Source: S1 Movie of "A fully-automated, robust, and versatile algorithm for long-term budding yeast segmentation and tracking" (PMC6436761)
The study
The authors present software that finds the boundary of each Saccharomyces cerevisiae cell in time-lapse images and follows each cell over time, without a dye or marker dedicated to segmentation. It works backwards from the last time point, using each segmentation as the seed for the preceding image. They test it on several imaging conditions and cell shapes.

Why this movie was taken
It is the example of cycling cells imaged with a 40X objective. Per the methods, cycling cells are the diploid strain PK220, in SCD (glucose) medium in a microfluidics chamber at 25°C, where cells are sandwiched and spread sideways. Both panels show the same phase-contrast field: left with computed outlines, right without. Outline colours distinguish individual cells; they are not fluorescence. Bright halos around cells are a phase-contrast effect. A label in the first frame marks "Dead Cells" at lower left. One frame every 3 min, printed clock 003 to 300 min, 100 frames. No scale bar is visible.

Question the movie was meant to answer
How do the computed outlines compare with the cells visible in phase contrast, from frame to frame, over the recording?

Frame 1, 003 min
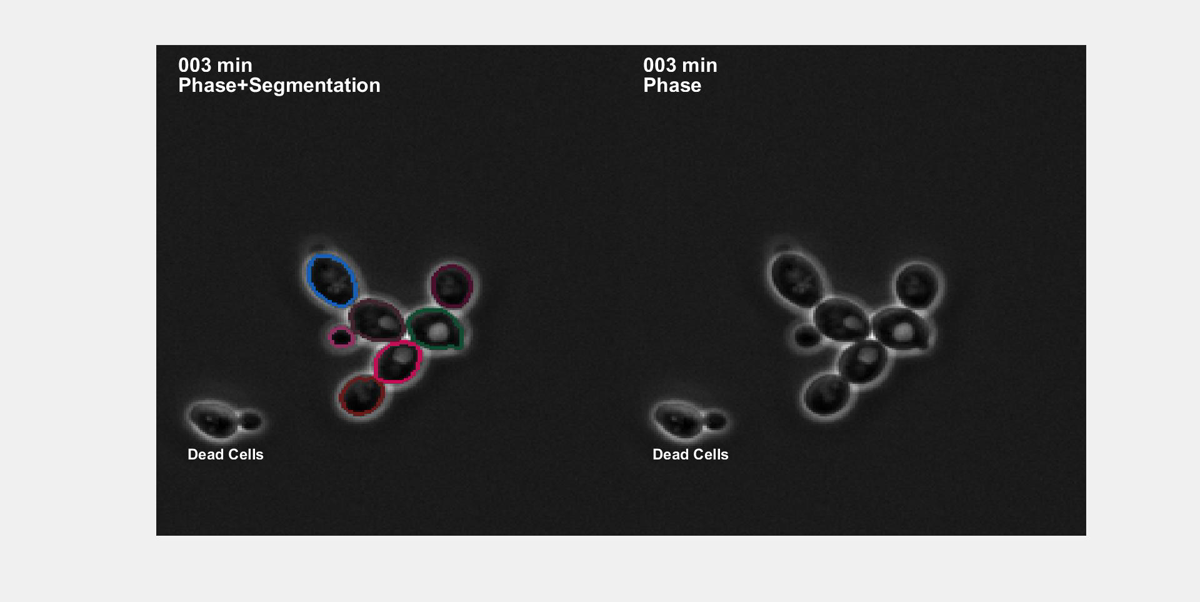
These are diploid budding yeast growing on glucose, a small clonal-looking cluster in which each cell grows by adding wall and membrane at one chosen site, the bud. In other work, G1 cyclin–Cdk activity triggers budding once a cell is large enough; polarised actin and secretion then feed the bud until mitosis, cytokinesis and septum digestion free the daughter. Diploids typically bud from either pole, and the chamber keeps their progeny spreading sideways. The experiment asks whether outlines computed backwards in time, each seeding the preceding image, stay on the real cell edges as buds appear and enlarge.

At 3 min the cells are at different cycle stages. Six large bodies and one small bud carry separate outlines; the bud sits against the central cell, probably its mother. The uppermost-left cell has a faint small body at its outer pole, probably a young or out-of-focus bud, which has no outline. A cell on the right tapers to a point that its outline includes, possibly an emerging bud. The pale round bodies inside three central cells are probably vacuoles, less refractive than the dense cytoplasm. The labelled dead pair, arrested with a bud still attached, is not outlined and offers a non-growing comparison.

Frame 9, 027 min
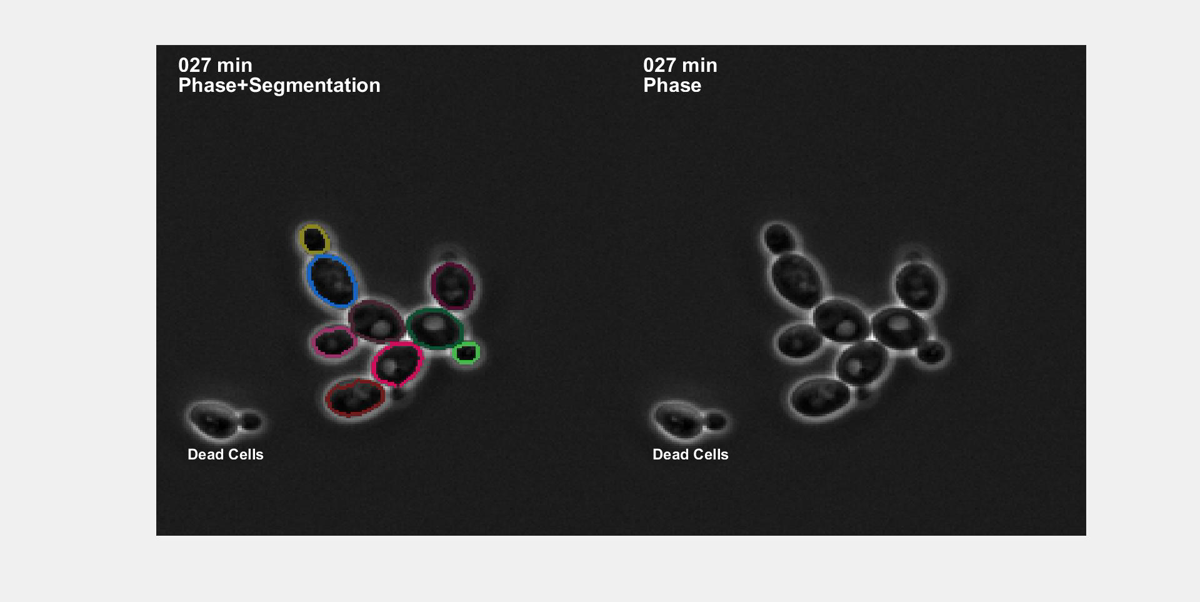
The budded cells are putting their growth into buds while their own bodies barely enlarge, as expected when secretion is directed to the bud; the cells that begin unbudded are still growing themselves. The lowest cell, which has no bud, gains about a fifth in outlined area from 3 to 27 min, whereas the uppermost-left and right-hand mothers gain about 1%. Its elongation up to 12 min adds almost no area, so it probably tips flat first and then grows.

The faint body on the uppermost-left cell was indeed a bud: it is outlined from 6 min and is a distinct oval by 27 min. The point on the right-hand cell was also a bud. By 12 min it has rounded out and the mother's outline has drawn back from it, but it gets its own outline only at 15 min. The central cell's older bud has grown into a sizeable oval.

Two more bodies, probably new buds, appear late and lack outlines: one between the two lowest cells, its mother unclear, and a faint one on the upper-right cell. Outlines therefore follow most established edges but miss the earliest bud stage, probably because tracing backward loses a shrinking bud. One exception is the lowest cell, whose outline dips inside its smooth upper edge at 27 min. The dead pair stays unchanged.

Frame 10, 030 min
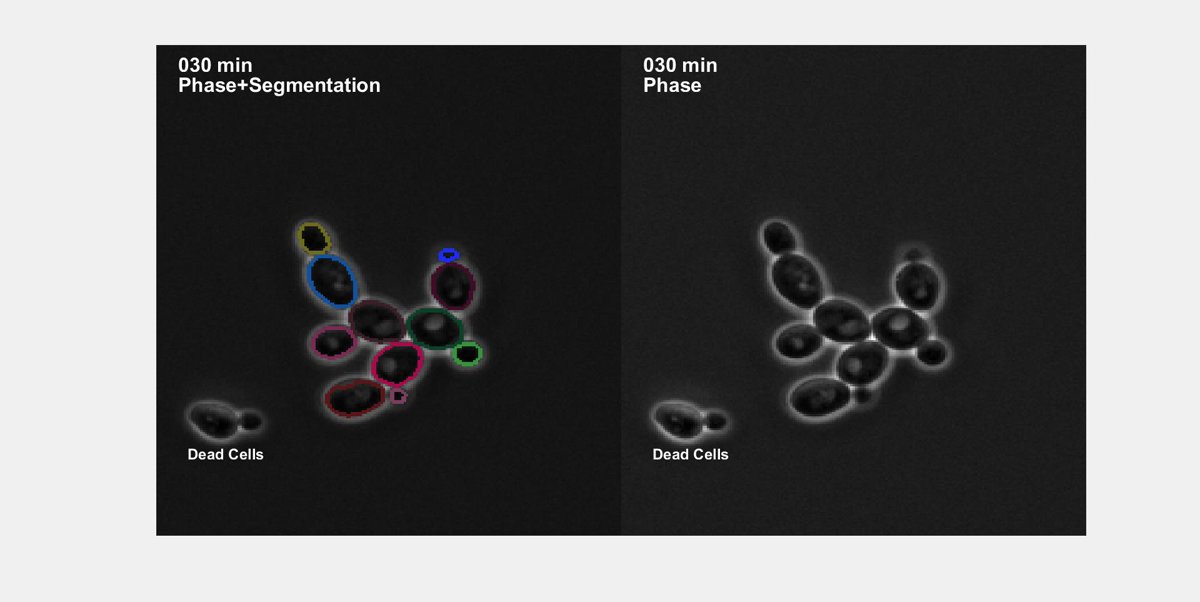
The two youngest buds have probably changed little in these three minutes; what is new is that the software now recognises them. Both bodies were already visible at 27 min and look almost the same in plain phase contrast, so the new outlines mark detection rather than bud emergence. The bud on the upper-right cell is still faint, perhaps because it lies partly out of focus, and its outline is a flattened sliver covering only part of it. The other bud sits against the pole of the lower central cell, which makes that cell its likely mother, although the lowest cell also lies close.

The upper central cell's vacuole looks less compact, which could be vacuole remodelling or a small focus shift. Older buds and the dead pair show no clear change. The lowest cell's outline still dips inside its smooth upper boundary, probably drawn to internal contrast.

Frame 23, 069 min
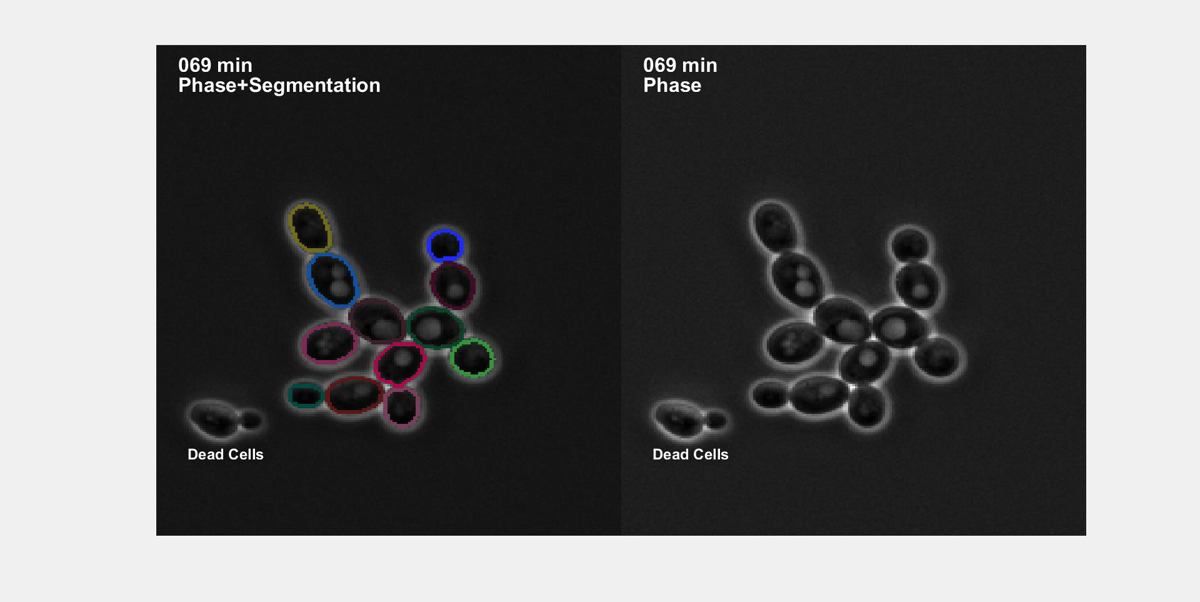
The cells keep channelling growth into their buds, and every bud enlarges while the mothers' outlined areas rise by only about 2–15%. The bud at the lower central cell grows from a speck into a sizeable oval, and the upper-right bud becomes a distinct round body. The uppermost-left bud approaches its mother's size but gains less after about 51 min, perhaps nearing mitosis; phase contrast cannot show nuclear division or cytokinesis here.

The lowest cell, after growing unbudded, starts its own bud at its outer pole, faint by 42 min and oval by 69 min. A yeast cell normally makes one bud per cycle, so this strengthens the lower central cell's claim to the other bud.

The uppermost-left mother's pale bodies go from several small lobes to one large body, then two lobes again, probably vacuole fusion and fission, although rotation or focus could contribute.

The newest bud again gains its outline only after becoming visible, at 45 min; established outlines expand with their buds. The dead pair stays unchanged.

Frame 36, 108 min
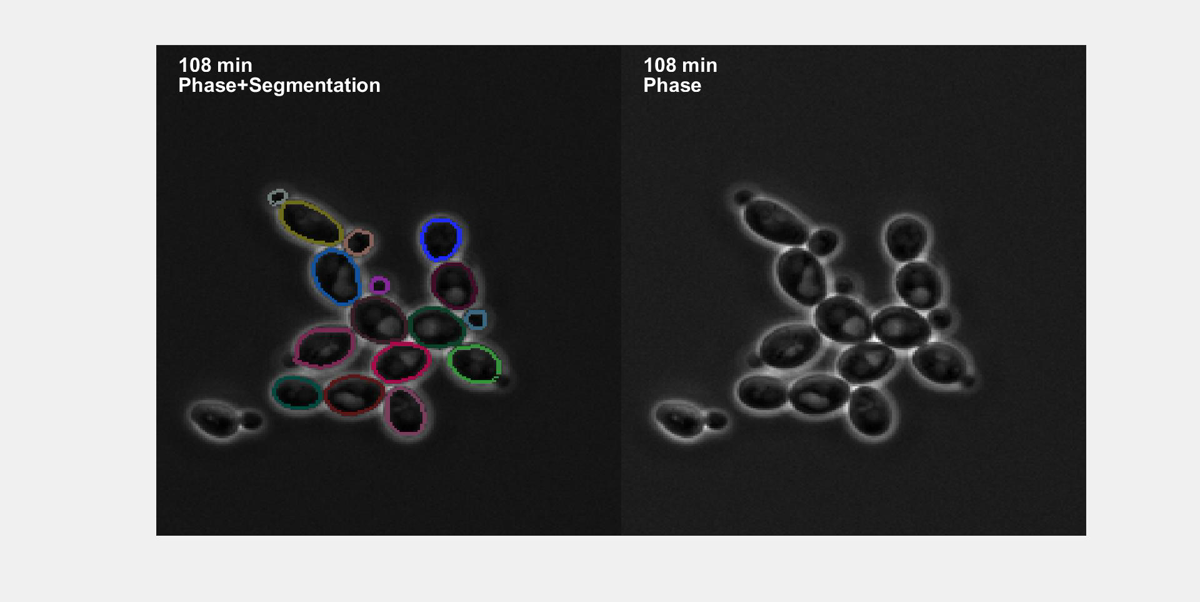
The three older mother–bud pairs begin a new cycle, and both partners appear to bud. The uppermost-left mother probably makes the bud at the junction with its former bud, faint at 90 min and clear by 96 min. That former bud elongates and swings by 81 min, suggesting a loosened septum, then buds at its outer pole by 102 min. The right-hand mother's bud is faint at 96 min and the central mother's at 99 min; their daughters show tips at their outer poles at 99–105 min. Mothers therefore bud roughly 3–12 min before their daughters, consistent with a short daughter G1 delay because these daughters are already large. Parentage is inferred from contact and the one-bud rule. The three younger pairs are still enlarging their buds.

The uppermost-left mother's two vacuole lobes merge into one long body by 93–96 min, probably by fusion. Its narrow end then points toward the junction bud, which would fit a vacuole being drawn toward its own bud and supports that parentage.

Detection lag varies: the right-hand mother's bud is outlined by 102 min, whereas the right-hand and central daughters' buds lack outlines at 108 min. At 102 min the right-hand daughter's outline had included its emerging tip.

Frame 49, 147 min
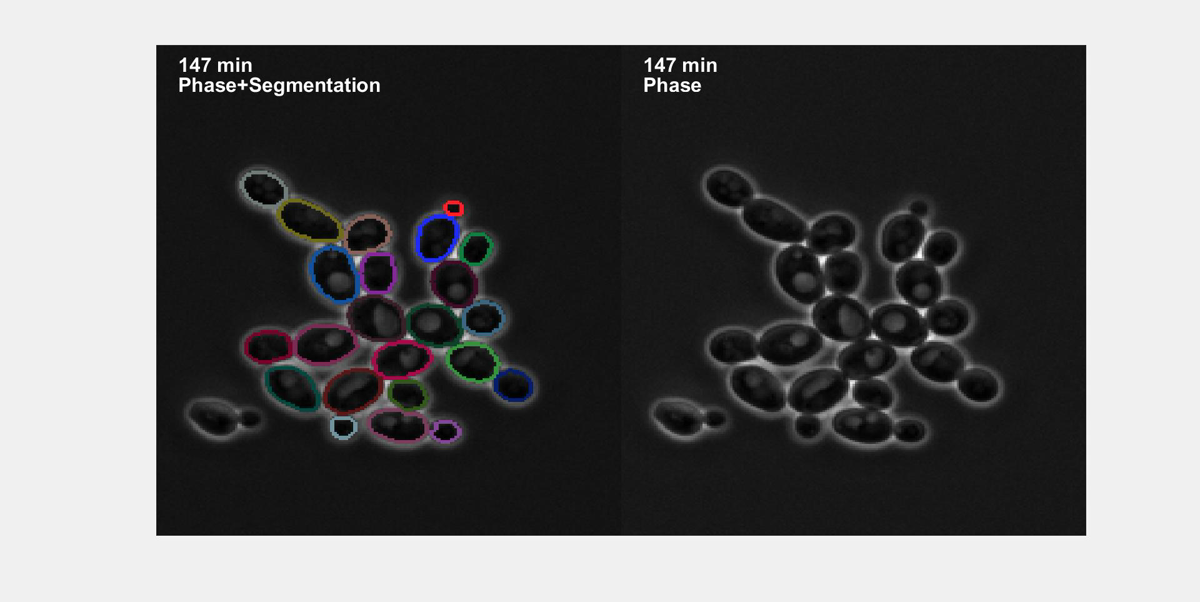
The three younger mother–bud pairs now enter their next cycle, with mothers budding before or together with their daughters. The upper-right mother's bud is faint by 114 min and her daughter's, at its outer pole, by about 132 min. The lowest mother's bud is faint by 129–132 min, while her daughter still lacks a visible bud at 147 min. In the lower central family both partners show a first sign at about 117 min; the daughter swings outward and has a distinct bud by 126–129 min. When their mothers rebud, the upper-right daughter's outline is about a quarter smaller than the lower central daughter's, as size control would predict for a late one. The lowest daughter is about as large as the lower central one yet waits much longer, so size alone does not explain the delays. In other work, daughters commit later than mothers of the same size (PMC2756959).

The six buds of the older pairs swell into large ovals, so secretion is still feeding them. The uppermost-left mother's vacuole becomes rounder by 129 min. The lowest mother's vacuole sends a thin tail to the neck of her new bud at about 132–141 min, then draws back as a long curved body. This is probably a segregation structure for inheritance, which elsewhere begins 10–20 min after bud emergence (PMC8627559).

All 23 visible living bodies are outlined at 147 min. The upper-right daughter's bud was visible but unoutlined at 141 min, so the lag for young buds persists. The dead pair has not grown.

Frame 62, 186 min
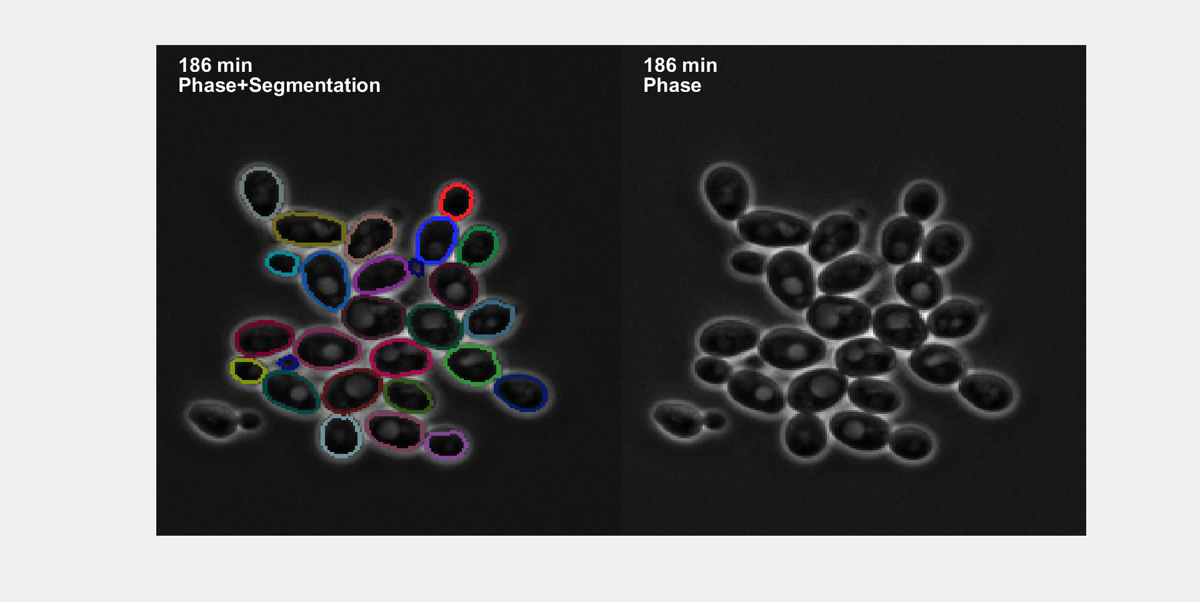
The older families enter a third round of budding while the younger pairs still feed their second-round buds. The lowest daughter finally buds by 153 min, some 20 min after its mother, completing the second round. The uppermost-left mother then makes a bud on its free side, faint at 168 min, clear at 171 min and oval by 186 min. Since its last bud appeared around 90 min, its cycle takes roughly 80 min. The latest siblings follow: the central mother's second daughter becomes pointed, and a separate body sits at that tip by 186 min. Another bud, of uncertain parentage, lies below the central daughter by 180 min.

The uppermost-left chain bends between 174 and 180 min as the end cell swings, suggesting a loosened septum. The lowest mother's curved vacuole rounds up by about 159 min, when a small pale body becomes visible inside her bud. That body is probably a vacuole in the bud, inherited through the earlier tail, though the crossing itself is not seen.

Outlines again lag at emergence: faint bodies beside the uppermost-left mother's second daughter and the central mother lack them at 186 min, and the right-hand mother's second daughter's outline includes a probable bud tip. The dead pair stays unchanged.

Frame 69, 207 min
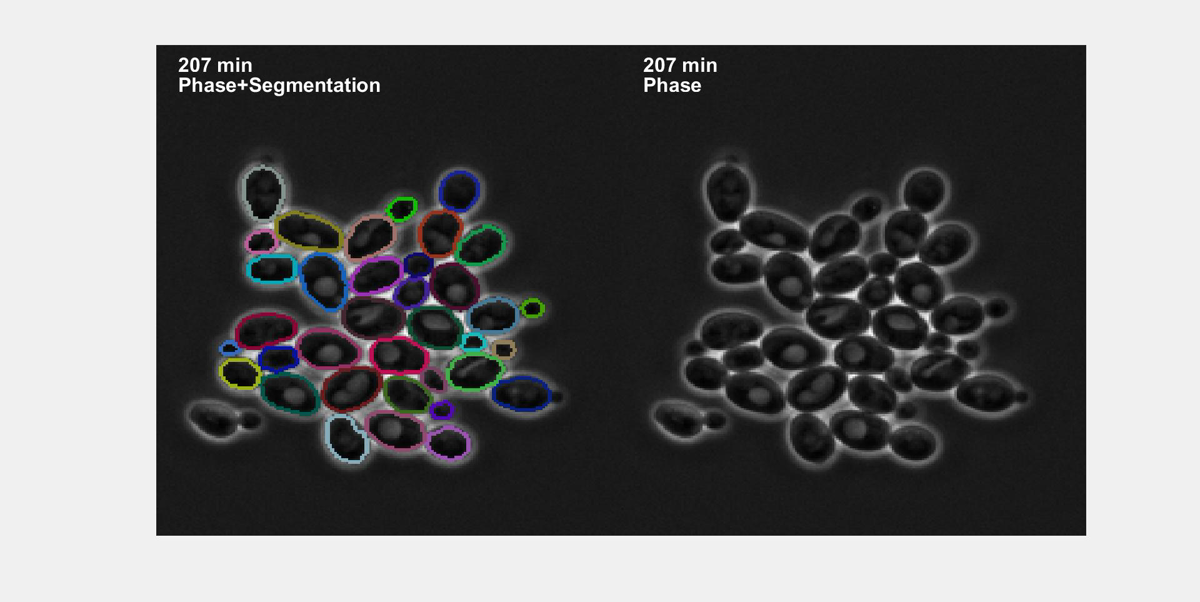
The colony is in a dense wave of third-round budding: nine bodies gain outlines in 21 min, most of them genuinely emerging buds. The uppermost-left mother's second daughter and the central mother now carry clear ovals where only faint bodies lay. The uppermost-left mother's first daughter probably makes the bud appearing by 192 min, because the neighbour it touches is itself still an enlarging bud. The suspected tip on the right-hand mother's second daughter was indeed a bud, visible apart by 192–195 min and outlined by 198 min. Several others lie in crowded junctions, so their parentage is uncertain.

Vacuoles lengthen in several budding cells, perhaps remodelling for inheritance, though none clearly crosses a neck. The right-hand daughter's becomes a straight rod at 207 min, pointing toward the small bud at its pole and suggesting that bud is its own.

Buds on the uppermost and outermost lower-right cells remain unoutlined at 207 min. One small outline near the lowest family shrinks between 204 and 207 min, probably a fitting error. Two upper-right cells change label colours at 192 min without any matching biological change, so the software loses their identities there. The dead pair stays unchanged.

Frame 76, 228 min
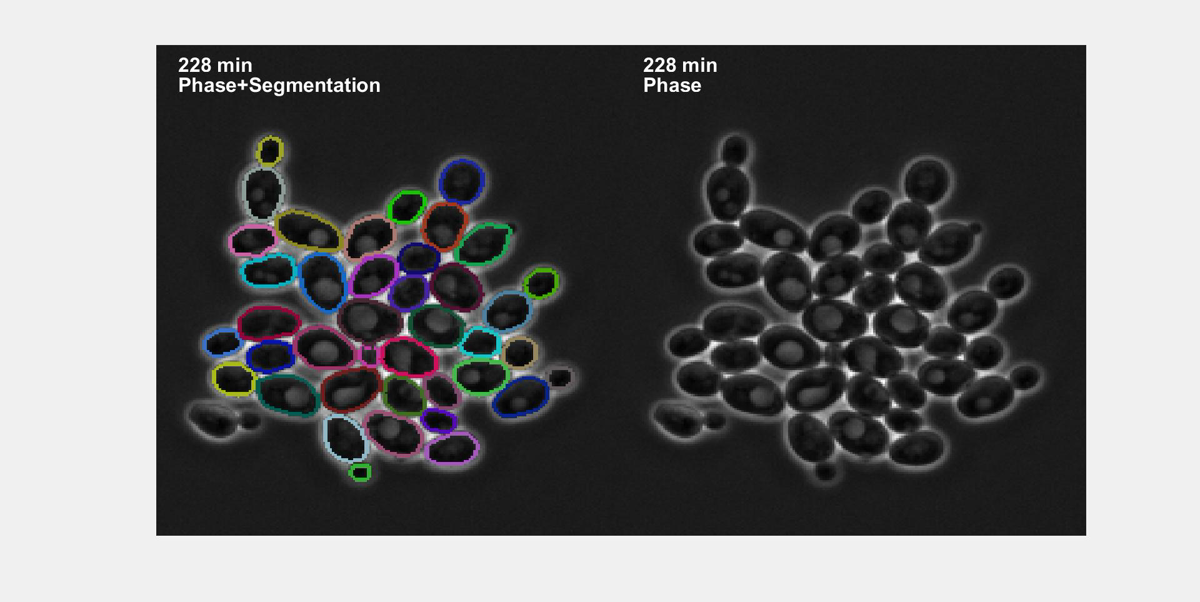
The third-round buds are now in their main growth phase, with secretion feeding ovals that widen steadily while most budded cells barely enlarge. The uppermost cell's bud grows from a faint speck to a distinct oval. On the right edge, one budded pair holds its angle until 222 min, then turns together by nearly 30° by 228 min, probably pushed by the buds swelling beneath it. Budding also spreads to later cells: the lowest cell shows a faint body at its outer pole by 219 min, and an upper-right cell becomes pointed by 225 min, with a tiny bud at that tip by 228 min.

Long vacuoles in several cells break into lobes or round up. The large central cell's vacuole ends as a broad round body, suggesting fusion after remodelling.

Outlines reach the uppermost and lower-right buds by 210 min and the lowest bud by 222 min, but the newest tip remains unseparated. A narrow outline between two central cells, present from 216 min, surrounds a dim body, possibly a squeezed bud of unclear parentage. The small outline near the lowest family recovers, supporting a fitting error. The dead pair stays unchanged.

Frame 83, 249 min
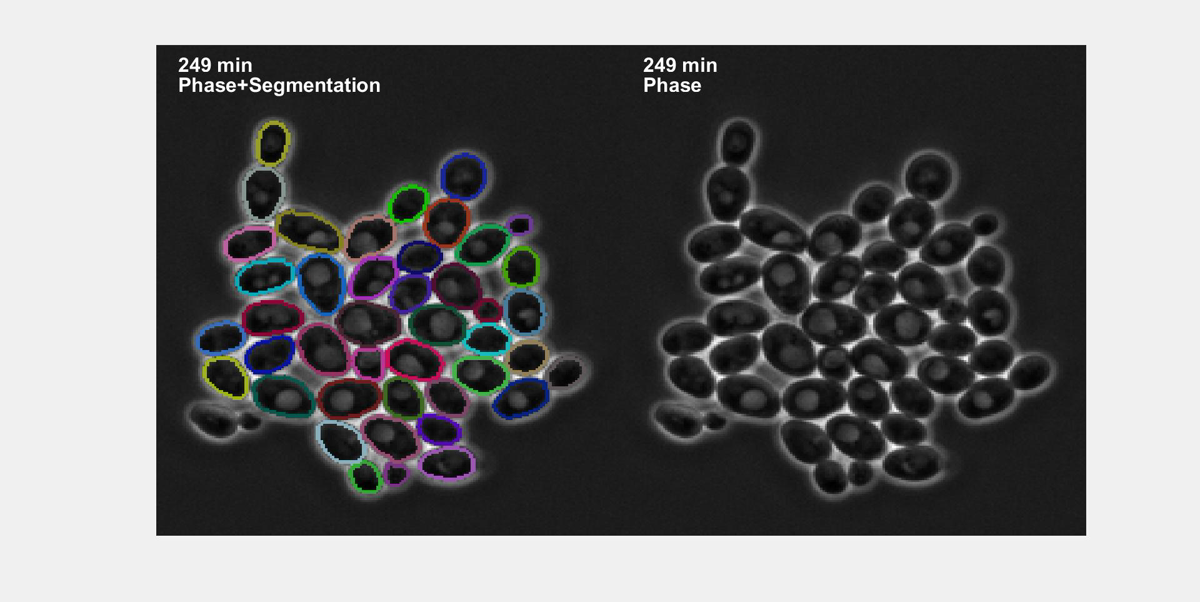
The colony is mostly enlarging third-round buds while a few late cells begin budding. The uppermost cell's bud lengthens to nearly its mother's length, and the upper-right cell's tip becomes a distinct small bud. The dim body between the two central cells swells into a rounded cell by 249 min, confirming a squeezed, growing bud. A new bud emerges beside a pointed upper-right central cell, probably its mother, and another appears by the lowest family, parentage uncertain.

The right-edge pair keeps turning in the same direction and stands upright by 243–249 min, about 80° from where it began at 222 min, its mother moving outward. Such a one-way turn suggests steady crowding by growing neighbours, although loosening at a neck could let the pair pivot.

A long vacuole in a lower central cell rounds up by 243 min, again suggesting remodelling.

The upper-right bud is separated from its mother's outline at 231 min but outlined only at 234 min; the other two new buds gain outlines by 237 min. A faint blur at the lowest right cell's outer pole, perhaps another bud, remains unoutlined. The dead pair stays unchanged.

